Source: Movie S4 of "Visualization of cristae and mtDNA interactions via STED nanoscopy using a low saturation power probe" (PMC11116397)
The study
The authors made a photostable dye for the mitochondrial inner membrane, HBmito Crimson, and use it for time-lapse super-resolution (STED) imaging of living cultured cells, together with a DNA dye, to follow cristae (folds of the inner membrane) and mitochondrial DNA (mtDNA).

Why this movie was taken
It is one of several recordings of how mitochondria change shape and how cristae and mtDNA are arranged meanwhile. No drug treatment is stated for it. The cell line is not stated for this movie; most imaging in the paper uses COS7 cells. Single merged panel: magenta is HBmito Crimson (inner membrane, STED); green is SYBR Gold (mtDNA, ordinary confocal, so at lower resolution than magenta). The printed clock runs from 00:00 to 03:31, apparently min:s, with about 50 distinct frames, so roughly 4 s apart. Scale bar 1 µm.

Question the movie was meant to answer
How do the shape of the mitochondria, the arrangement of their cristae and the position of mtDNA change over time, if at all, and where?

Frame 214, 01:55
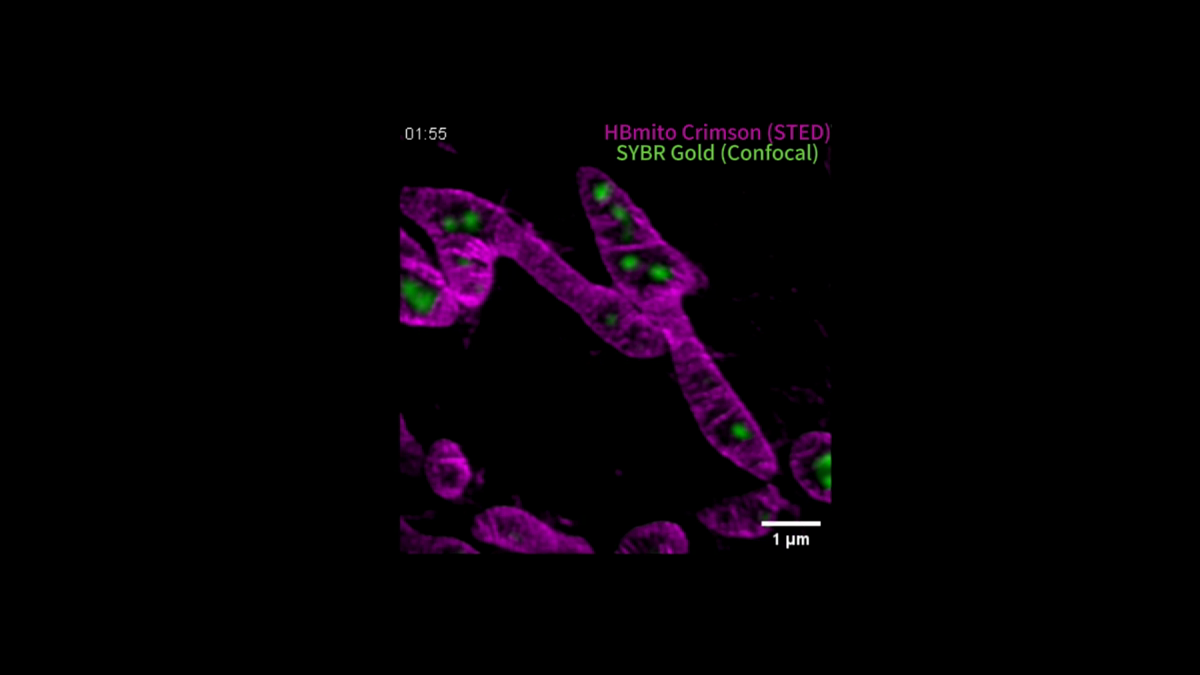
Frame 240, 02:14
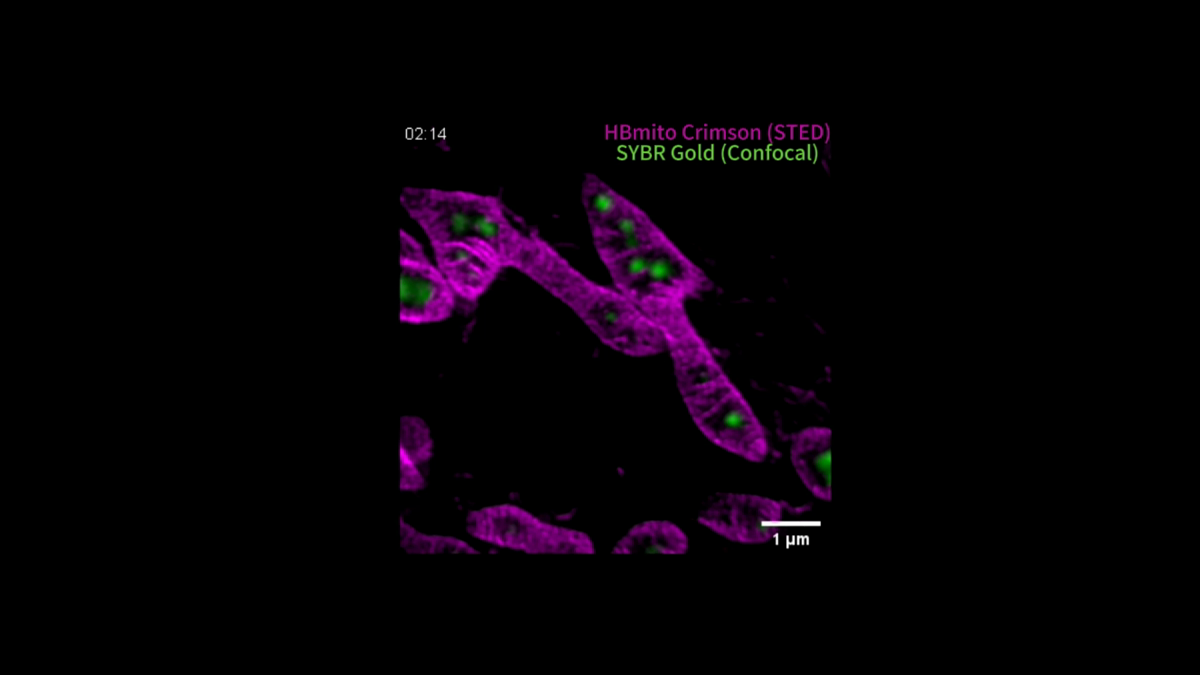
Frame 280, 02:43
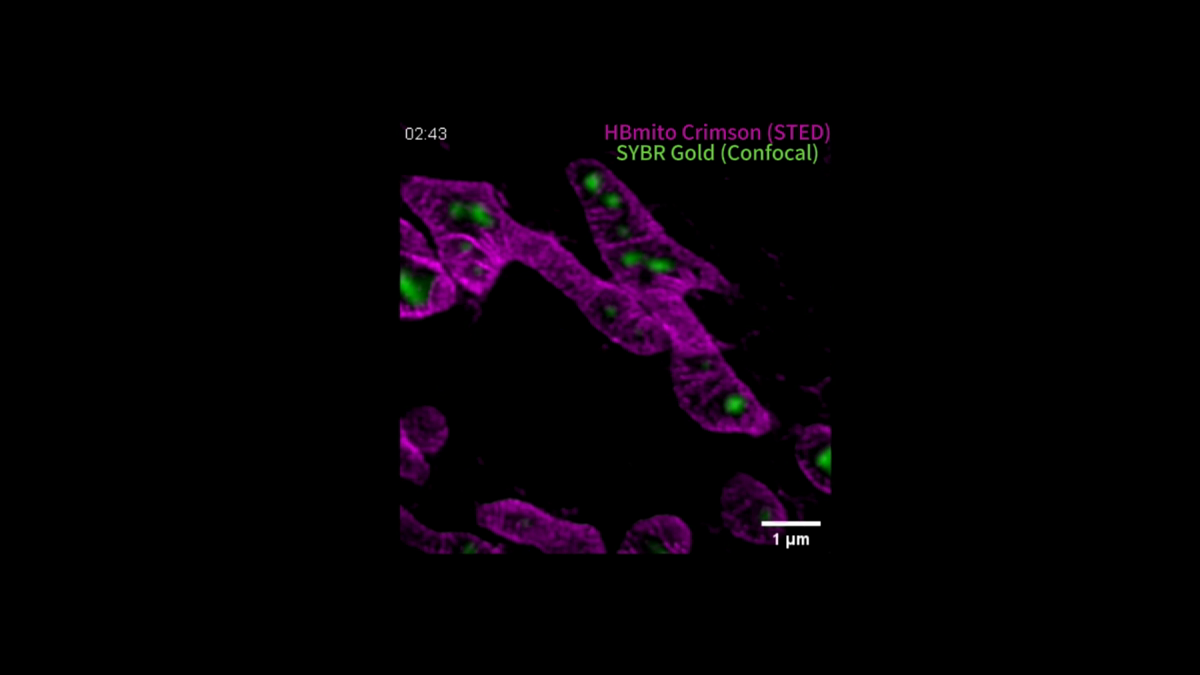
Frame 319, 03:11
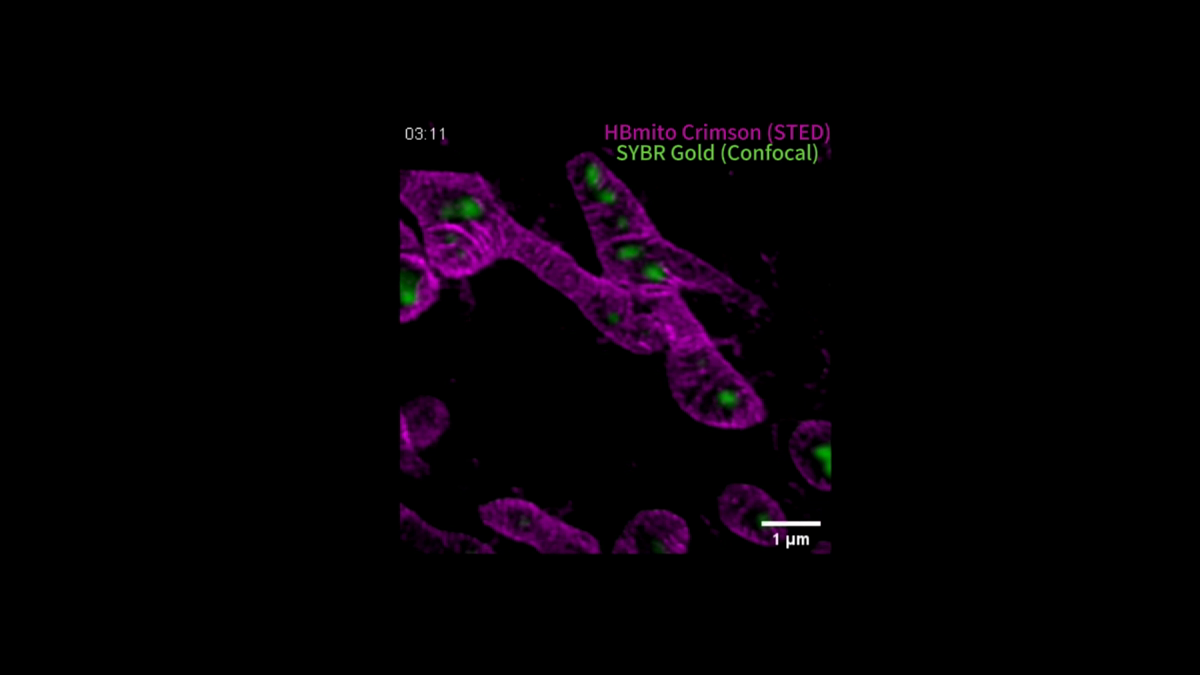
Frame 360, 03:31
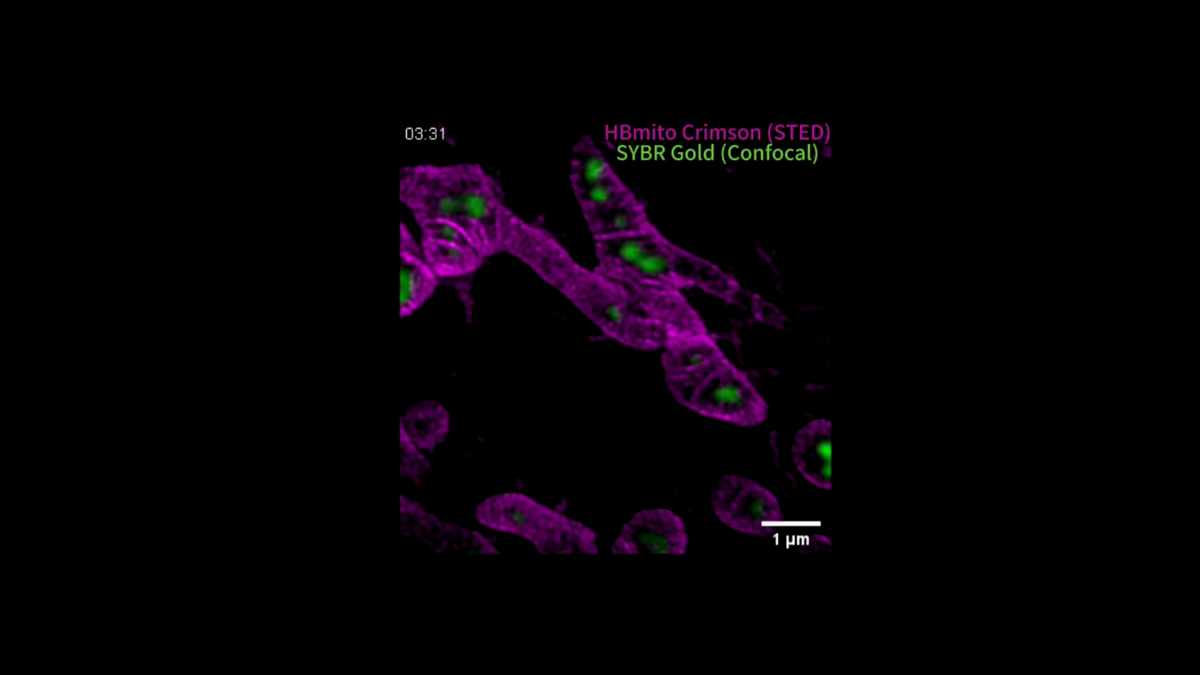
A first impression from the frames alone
Branch elongates for about a minute without visible mtDNA while a nucleoid pair stays at its base. Seen: from about 02:33 the branch lengthens by roughly 1 µm or more. It is about 0.5 µm wide near its base and has sparse internal cristae, yet no SYBR Gold enters it. Two bright nucleoids remain at the mouth. Known: in COS-7 cells, tubules of this width usually receive nucleoids. Inference: a physical barrier seems unlikely, so the nucleoids may be tethered to inner membrane at the branch point, or lack the Mic60–Miro1 link to the puller. This could be a way to build DNA-free mitochondrial extensions.

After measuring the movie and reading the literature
New mitochondrial branch grows while DNA stays behind
In one recorded event, a new side branch of a mitochondrion grew about one and a half micrometres in a minute with no visible DNA entering it while two DNA spots stayed at its base, an outcome an earlier study already counted in roughly two of five similar events.

Mitochondria can sprout side branches; does their DNA follow? In Movie S4 one new branch forms. A shoulder appears at clock 01:16 beside two DNA spots, stays short for about a minute, then grows to the end. From the outer DNA spot the tip moves from 0.97 to 2.59 µm in about 67 s (tips read by eye). The movie has 23 distinct images 9.6 s apart, so growth rests on seven images after a starting one. The branch narrows from 0.8 µm at its mouth to about 0.3 µm near its tip.

No DNA spot is seen in the branch in any of the seven. Green there stays below 5 levels past the base spot's edge, against 121-157 at the brightest base spot. Artificial spots of 15 levels placed in the branch were found in 7 of 7 positions, but of 10 levels in only 1 of 7. Against a firm absence, the display clips its background, the dye bleached by about 61% early, and a dim nearby spot is lost in the last image. The tip is also faint. The observation is confirmed for DNA above that limit.

The branch outline joins the tubule, and its root is not doubled in brightness, though the control for that test was poor. It is most likely one mitochondrion.

Why does the DNA stay? Nothing in the recording can name the cause. The base spots shift by 0.13 and 0.22 µm during growth and two other spots by 0.17 and 0.21 µm, so they are no more fixed than others, which weakens the tether idea. Qin et al. (PMC7478960) counted nucleoids entering in 57% of 42 tubulation events and otherwise staying for over 2 min; 70% of 23 tubules over 200 nm held one. Staying behind is therefore a common outcome, although a minority one for wide tubules. Their tubules are thinner and faster, so a shared motor mechanism is an inference.

The source paper describes this very branch, with sparse cristae and mtDNA close to the branch point, and Fig. 4d shows it empty without saying so. Fig. S13 places it beside Qin's event without noting the contrast. Tips this far from DNA lie in the tail of Fig. 3d. No other opened movie has a new side branch, so repetition is untested; in Movie S5 an existing tip moves away from its last nucleoid (by eye).

Verdict: a real event of a known kind. What remains is one crista-level view of a staying pair. A decisive test would follow many branches in 3D, with and without Mic60.

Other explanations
1. Specific tether or missing Mic60-Miro1 link (first reader), about 10%. For: Mic60 loss makes nucleoids less likely to enter tubules, and the pair keeps its spacing. Against: 2 of 2 comparison nucleoids away from the branch are as still. No marker; untested.
2. Confinement by cristae, about 25%, compatible with the best reading. For: a bright transverse crista lies above the pair and strands beside it; the paper argues cristae tether mtDNA (Fig. S12). Against: no fold visibly closes the mouth on the branch side. Untested beyond one event.
3. DNA present but too dim or out of focus: about 15% in the tip third, 5% nearer the base. For: clipping, bleaching, faint tip, and a dim neighbour lost in the last image. Against: spike-ins of 15 levels found in 7 of 7 places; but those test display detection, not focus.
4. A separate overlapping mitochondrion, about 7%. For: one crossed this region before 01:07. Against: it lay lower, the branch outline joins the upper tubule, and magenta at the branch root is not doubled (40-58 against 48-53 in the tubule). That test is weak: its positive control at the known crossing was bright at only 1 of 3 points (137; 70 and 73 at the others).
5. Light damage contributing, about 20%. For: magenta filaments, swelling and sparser cristae increase through the movie. No low-light control.

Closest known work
PMC7478960 (Qin et al. 2020; opened, passages) is nearest. Same: COS-7 cells, tubules drawn from the side of a mitochondrion near nucleoids, and a counted class where the nucleoid stays at the start site for over 2 min; Mic60 loss lowers entry. Differs: thinner, faster tubules; cristae not resolved. Left as new: only the view of cristae around a staying pair at a wide branch, in 1 event.
PMC11385563 (commentary, passages): nucleoids fill the branch-point void; no mtDNA-free branch in the passages.
PMC6143240 (passages): SYBR Gold method and bleaching; no branch result in the passages.
PMC6712041 and PMC8610998 (abstracts only): nucleoids in crista voids; semi-regular spacing.
Searches for a side-branch paper with cristae gave only the source paper and its commentary among close hits.

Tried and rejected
Column-wise branch outlining broke in several images; lengths not used. Geodesic nucleoid distances had mask holes over dark nucleoid voids and sometimes lost the mouth nucleoids, giving 3.3 µm where the straight distance is 2.6 µm; not used. The Movie S5 tip finder locked onto a neighbour. The first crops in checks were badly placed. The overlap-brightness test had a poor positive control. One search for earlier tubulation work found nothing nearer than Qin et al..

